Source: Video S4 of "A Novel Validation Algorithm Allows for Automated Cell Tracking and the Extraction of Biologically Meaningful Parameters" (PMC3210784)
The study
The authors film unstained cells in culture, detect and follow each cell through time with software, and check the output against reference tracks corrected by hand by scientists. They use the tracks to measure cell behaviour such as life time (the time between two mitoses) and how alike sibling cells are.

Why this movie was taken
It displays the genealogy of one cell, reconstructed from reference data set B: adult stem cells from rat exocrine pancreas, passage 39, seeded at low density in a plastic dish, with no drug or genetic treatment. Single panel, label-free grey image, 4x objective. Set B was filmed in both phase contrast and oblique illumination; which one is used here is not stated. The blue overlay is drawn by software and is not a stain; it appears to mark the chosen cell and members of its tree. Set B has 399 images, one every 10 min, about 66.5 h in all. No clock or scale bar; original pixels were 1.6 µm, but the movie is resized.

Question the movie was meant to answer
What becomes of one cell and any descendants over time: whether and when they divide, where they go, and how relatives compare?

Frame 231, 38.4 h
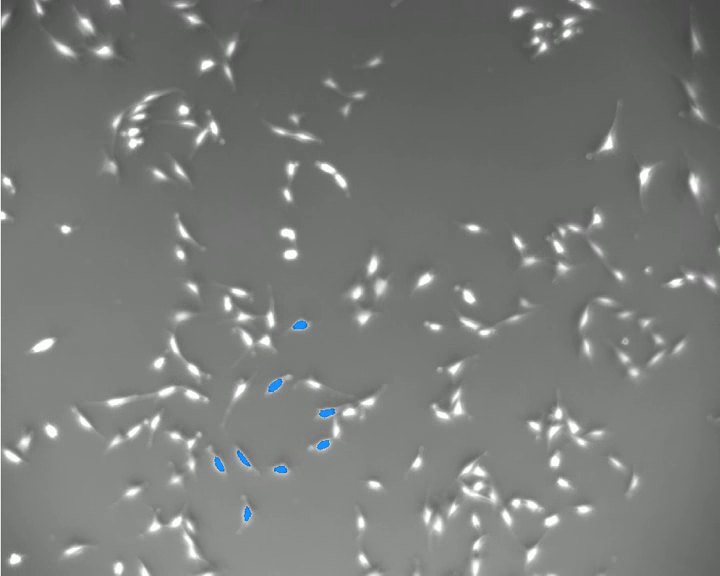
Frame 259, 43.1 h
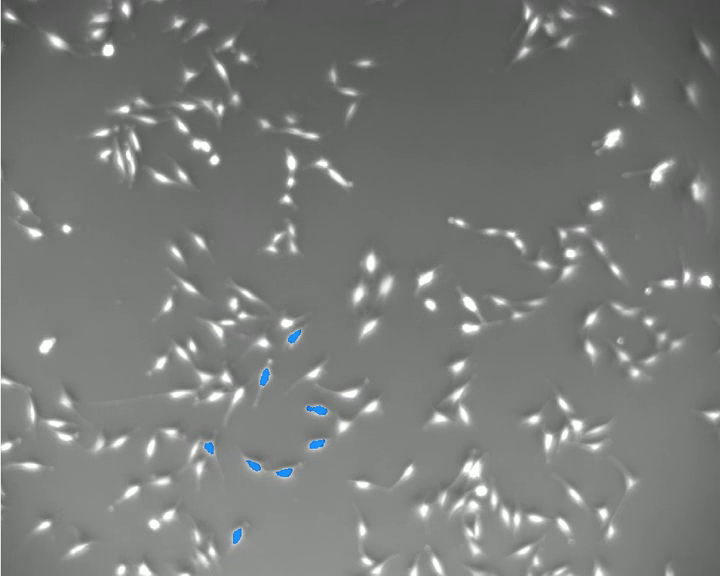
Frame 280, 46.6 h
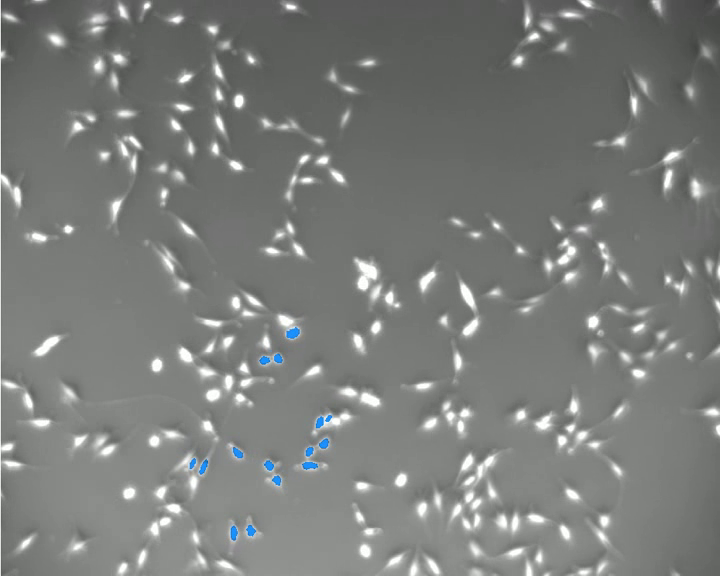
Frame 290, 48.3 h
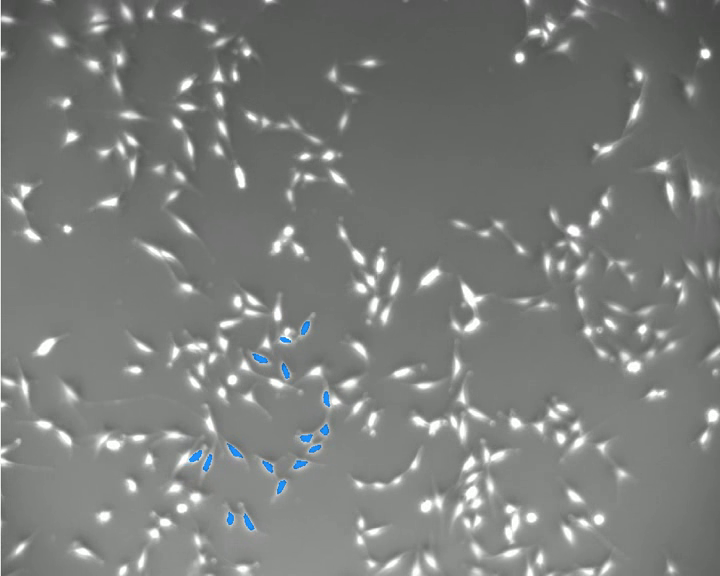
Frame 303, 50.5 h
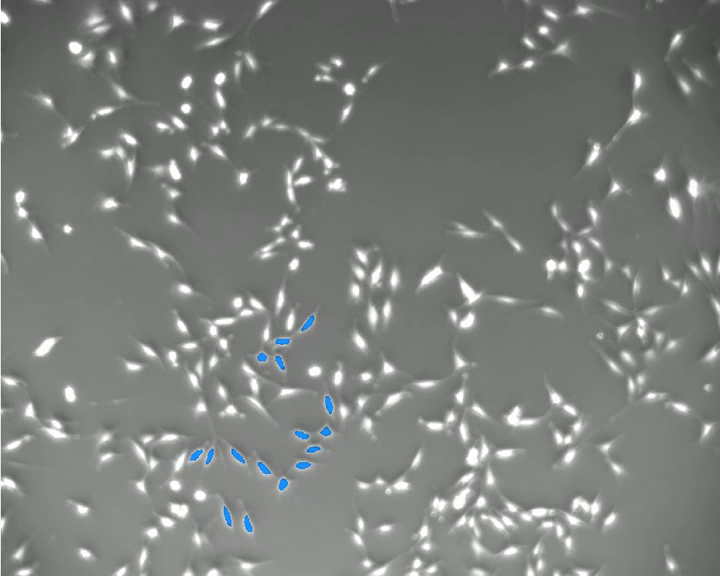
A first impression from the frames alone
A large cell stops dividing for about 28 h and flattens into a disc while its surroundings fill with dividing cells. Seen: the flat disc reported late in the notes can be followed back through the contact sheets, near the same place, to a large spindle at 38.4 h that stretched very long at 41.8 h. No division of it appears up to 66.5 h, while the marked line nearby ran two full rounds and began a third. It changes from spindle to disc by about 57 h and barely travels. Inference: a cell newly entering quiescence, senescence or differentiation, or one that replicates DNA without dividing. Its large size and flat margin resemble a senescent cell, but size alone does not establish that. The follow-back makes this a long exit from division rather than a brief pause.

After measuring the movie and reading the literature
Two newborn cells rejoin, then stop dividing
The large cell that stopped dividing formed when two freshly separated daughter cells came back together into one body, which then stayed undivided for the remaining 30 hours; why it stopped is not settled, because two cousins that had separated normally also seemed to stop.

The first reader's observation holds for the one cell named, but its start is wrong. The cell can be followed to the end without a swap or division. It begins when its mother rounds up at frame 204 and divides. The two daughters move apart until their centres are 37.6 px apart, with background brightness between them, then within half an hour come back and become one body. Phase contrast of the same field shows the same. Nothing separates again for 30 h, against a usual cycle of about 12 h when sparse and 20 h when crowded.

That much is seen. That a bridge between the daughters regressed and left one cell with two nuclei is inferred. Nuclei are not visible, and fusion of fully separated sisters is not excluded.

A second cell in this field was also born by rejoining, at 113-114. It spread very wide and divided about 39 h later. So 2 of 2 known rejoined cells stayed undivided at least 30 h, and 1 of 2 then divided. Both came to notice because they were long undivided, so this count cannot show that rejoining causes arrest, and a permanent exit is unproven.

The strongest evidence against a causal reading comes from the same family. The mother's sister divided normally, yet I saw neither of her 2 daughters divide in about 33 h, and at least one grew as large. Either rejoining and their stop are separate, or something inherited from the grandmother produced both. Their tracks were followed by eye through contacts, and this is one family only.

'Flattens into a disc' needs care. The cell is round and bright in phase for about 3.5 h before it becomes a dark-centred ring, and the disc covers less area than the earlier spindle. Senescence, differentiation and a failed second mitosis are untested.

Two other fields gave 0 clear cases, but the search found only 1 of the 2 known events, so no frequency is claimed.

The parts of the paper I read do not mention the event; it classes merged cells as tracking errors and calls fusion rare. Spontaneous failed division with some products dividing again is known in mouse fibroblasts, and work on human fibroblasts argues that failed division itself need not arrest cells. This is a clear new case of a known kind. Whole-family tracking with nuclear and p21 markers would decide between the explanations.

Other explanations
ABOUT ORIGIN
1. Fusion of fully separated sisters instead of bridge regression, about 15%. For: gap brightness reaches background at 212-215. Against: a thread at main 211. These images cannot decide.
2. One daughter slid over the other or left unseen, about 7%. Against: two outlines merge into one in phase contrast and nothing leaves for 30 h.
3. Splice or display artefact, under 3%: main movie, S2 and S3 agree.

ABOUT ARREST
4. Exit shared by the family, inherited from the grandmother (damage, differentiation or senescence), failed division being one sign, about 25%. For: 0 divisions seen in 3 of 3 final cells of this family while adjacent families divide. Against: one family only; cousins followed by eye through contacts; the second rejoined cell's relatives were not examined.
5. Slow or arrested cells unrelated to rejoining, including contact inhibition, about 20%. For: other long undivided tracks exist. Against crowding: it stops in a sparse patch while neighbours divide.
6. Not decided among these, or several together: about 15%.
7. A second failed division at 340-361 (round and bright 3.5 h, no furrow): not excluded, but it comes about 20 h after rejoining and cannot explain the earlier stop. Its texture differs from the smooth bright mitotic spheres nearby.

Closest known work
Nearest opened: PMC13147676 (passages). Untreated mouse embryo fibroblasts spontaneously double their genome, over 80% of observed events by failed cytokinesis in time-lapse; about 30% of binucleate cells divide again; p53 rises. Same: spontaneous failure, with later division or arrest. Different: mouse, early passage, nuclear and cell-cycle markers. Left as new here: rat pancreatic cells at passage 39, sisters that spread well apart before rejoining, and normally separated cousins that also seem to stop; I read passages only, so its movies may contain the second.
PMC554097 (passages opened). Drug-made binucleate human fibroblasts rarely enter S phase, but the authors conclude that tetraploidy and failed cytokinesis do not themselves cause arrest. Same: arrest accompanies failed division and cause is disputed. Different: drugs. It counts against a simple causal reading of mine.
PMC13047055 (abstract in search only): daughter re-coalescence and polyploidy in mouse cells with over-long chromosomes. Similar rejoining; engineered cells.
PMC4505553 (abstract only): failed cytokinesis in fibroblasts of mutant mice, with p21 rise.
No rat pancreatic stem cell hit in one search.

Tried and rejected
Neighbour swap: rejected. A cousin fusing with an unrelated newborn at 232-245: rejected, three cells are visible to the right by 254-257. Cousins rejoining at 216-221: rejected, they touch and part. Large size as proof of rejoining: rejected, an unfused cousin reaches similar area. Fusion as proven cause of arrest: not kept, because of the cousins. Permanent exit: not kept, because the second rejoined cell divided. Automatic search for rejoining in S2: 888 nominal splits (not all mitoses), 22 candidates; it found 1 of 2 known events and missed the other; the 12 other candidates inspected were touching or overlapping cells. S5 and S6: 29 candidates, 20 inspected, 0 clear. No rate is claimed. A long track at (235,578) was not a rejoined birth. A first segmentation of S5/S6 gave no output.

